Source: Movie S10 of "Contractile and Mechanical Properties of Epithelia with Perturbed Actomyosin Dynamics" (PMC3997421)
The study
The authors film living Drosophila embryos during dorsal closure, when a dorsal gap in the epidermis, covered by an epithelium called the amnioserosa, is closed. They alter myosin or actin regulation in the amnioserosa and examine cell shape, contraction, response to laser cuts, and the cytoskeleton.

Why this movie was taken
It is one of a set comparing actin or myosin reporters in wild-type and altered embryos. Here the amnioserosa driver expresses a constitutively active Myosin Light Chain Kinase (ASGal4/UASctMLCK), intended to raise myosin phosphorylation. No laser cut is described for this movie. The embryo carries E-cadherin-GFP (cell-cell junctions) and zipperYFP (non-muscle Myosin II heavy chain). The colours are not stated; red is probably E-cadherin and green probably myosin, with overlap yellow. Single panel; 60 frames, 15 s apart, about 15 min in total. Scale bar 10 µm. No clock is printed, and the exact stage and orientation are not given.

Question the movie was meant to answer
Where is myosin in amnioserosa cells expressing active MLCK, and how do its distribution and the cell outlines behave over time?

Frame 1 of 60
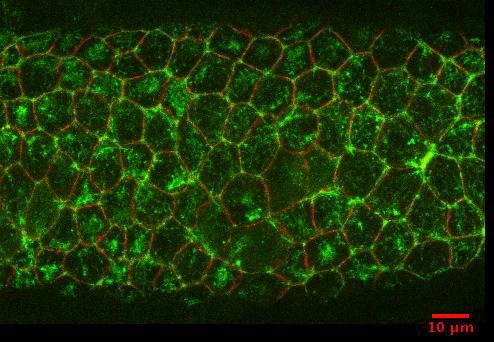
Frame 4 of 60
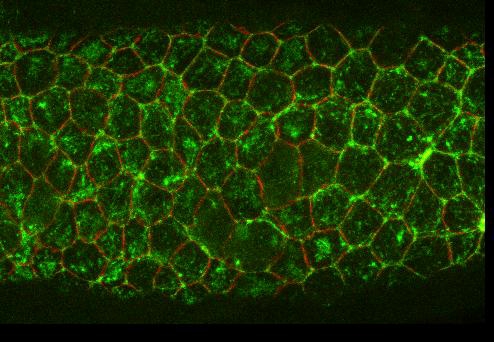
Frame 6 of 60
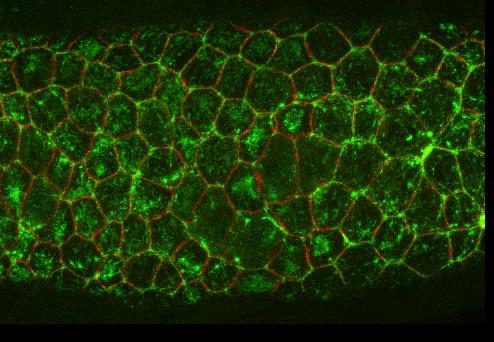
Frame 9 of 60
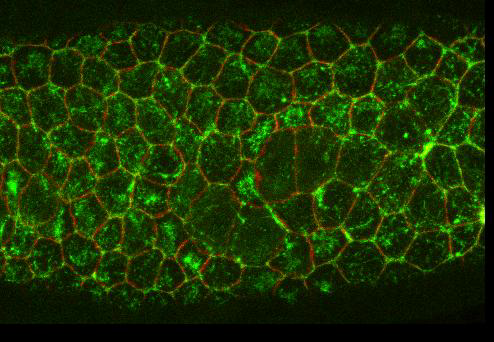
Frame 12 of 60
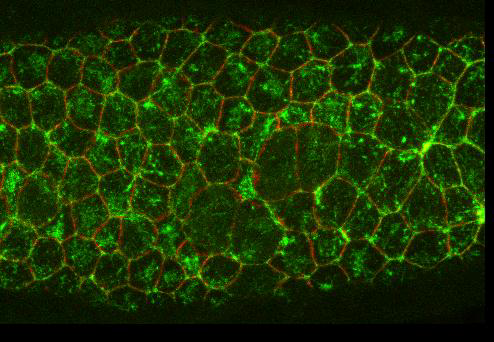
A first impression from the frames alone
A few scattered large cells keep a different myosin state throughout: smooth apex, low speckle, discrete transient patches. Seen: these cells stay identifiable for 15 min. They lack the fine persistent apical specks of their neighbours, and their myosin appears as a haze that condenses into single patches and clears. Several narrow and widen strongly, but they return to the smooth state rather than converting to the speckled type. Known: the notes report that the wild-type movie of the same reporters shows larger cells with smooth apices and discrete foci. Inference: these may be cells with little or no active MLCK, because GAL4/UAS expression can vary between cells. That would give an internal near-wild-type control under the same imaging and stage. It would also suggest that the speckled texture and small apex are cell-autonomous effects of the kinase. Alternatives are cells stretched by stronger neighbours, a separate cell state, or domed apices imaged through cytoplasm.

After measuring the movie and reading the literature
A few kinase-embryo cells look like normal cells
In one fly embryo engineered to over-activate the motor protein myosin, 5 of 62 tracked interior cells carry far fewer fine myosin specks than their neighbours and pulse with soft patches resembling those of normal cells, possibly because the engineered gene is weak or off in them, which was not tested.

What is untested comes first: nothing in this movie reports kinase level, light-chain phosphorylation or depth, and no second kinase movie carries the myosin reporter. The cause of what follows is inferred, from one embryo.

Active myosin light chain kinase is meant to push myosin into filaments in every amnioserosa cell. Most cells here have many fine, mobile specks and small apices. Five of 62 tracked interior cells do not: they are larger, their myosin is a haze, and by eye it sometimes condenses into a soft patch and clears.

The observation stands in that form. The five have low speck scores (6.0-7.6 vs a median of 10.9) and about a third of the speck density. They were chosen for smoothness, so the P value is only descriptive. Cells across the tissue keep their rank over 15 minutes (rho 0.72). In all five, area falls as myosin rises. Size does not explain the difference: four of four equally large speckled cells score 9.9-12.5, and area matching leaves the gap. Focus explains only part: borders are slightly broader, but blurring other cells to match does not bring them down to the smooth range; a real z-stack could still overturn this.

Several measurements narrow the claim. Specks are graded, with intermediate cells, and rise during contraction in four of five, at times near the ordinary level. Lower border myosin is not clean evidence, because E-cadherin falls too and vertical borders show no drop. Pulse period and patch contrast do not separate the groups, so single-patch pulsing rests on the eye.

Uneven GAL4 expression is the simplest cause, about even odds. Three of five cells match the wild-type mean area of about 190 µm², twice the kinase mean; two do not. Their patches look like wild-type foci. Resistance through ploidy or lineage would look the same. A still in Fig. 5F shows about two comparable cells, unmeasured.

The source paper does not mention such cells and says the network did not form unique foci in individual cells. The general lesson is in print: a 2025 paper with marked mosaics found kinase-positive amnioserosa cells smaller than negative neighbours, with more myosin. What is left is modest: a possible internal control, and a warning that pooled averages may include escapers. A nuclear reporter under the same driver would settle it.

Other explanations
1. Domed apex or focus. For: broader E-cadherin lines, 1.01 vs 0.87 px, and dimmer E-cadherin. Against: blurring the other cells to 0.97-1.09 px lowers DoG from 10.95 only to 9.6-8.7, not 6-7. Digital blur is not optical defocus: apex and junction could lie at different heights, which needs z-stacks. About 20% as main cause; likely a minor contributor.
2. Passive stretching or dilution by stronger neighbours. For: large, rounded cells. Against: 4 of 4 large speckled cells checked, and the area-matched comparison; cells shrink as their own myosin rises. Whether neighbours of smooth cells differ from other cells was not tested. About 10%.
3. A natural state or history (ploidy, lineage) that resists ctMLCK. For: 4 of the 5 form two adjacent pairs, which would also fit inherited driver silencing. None of the five is lost in 15 min, against delamination. About 18%, not testable here.
4. Noise or display artefact. Against: same frames and illumination as neighbours, and persistence. About 2%.

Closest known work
PMC12402285 (opened, passages read): the nearest. prd-GAL4 mosaics show ctMLCK-positive amnioserosa cells are smaller than negative neighbours, with higher junctional and medioapical myosin. With AS-GAL4 ctMLCK, 'most' cells show a medioapical Rho sensor. Same: differing kinase level goes with differing area and myosin in neighbouring cells. Different: mosaicism is deliberate and marked; the passages read describe neither scattered smooth cells under the amnioserosa driver nor speck texture. Left as new: only the description of 5 scattered smooth cells in one unmarked ctMLCK embryo.
PMC3997421 (source, opened): describes the ctMLCK phenotype as uniform.
Not opened, search abstract openings only: PMC5217119 (GAL4::UAS variegation in ovarian follicle cells); PMC5383858 (variable, unstable GAL4 enhancer activity in epithelia); PMC3174941 and PMC4656187 (amnioserosa pulsation).

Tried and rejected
- Size dilution: not sufficient.
- Defocus: not sufficient in the digital blur test, but a contribution is likely.
- Pulse period or peakedness as a discriminator: no difference.
- Two clean classes: not shown.
- Cell-autonomous loss of border myosin: not supported after looking at E-cadherin and border orientation.
- Longer-lived specks as a discriminator: frame-to-frame DoG correlation is lower in smooth cells (0.46-0.57 vs median 0.62), but low contrast alone could give this.
- Direct intensity match to S6: not relied on, as display scaling differs (DoG/mean 0.068 wild type, 0.129 smooth, 0.192 others).
- Area spikes of tracks 4 and 142 are segmentation merges, so their area CV was not used.
- 'Several narrow and widen strongly': clear in 1 of 5 (track 47); moderate in track 7 (about 160-205 µm²).
- Not run: neighbour-of-smooth comparison, blind scoring, patch counts per cell, measurement of Fig. 5F.

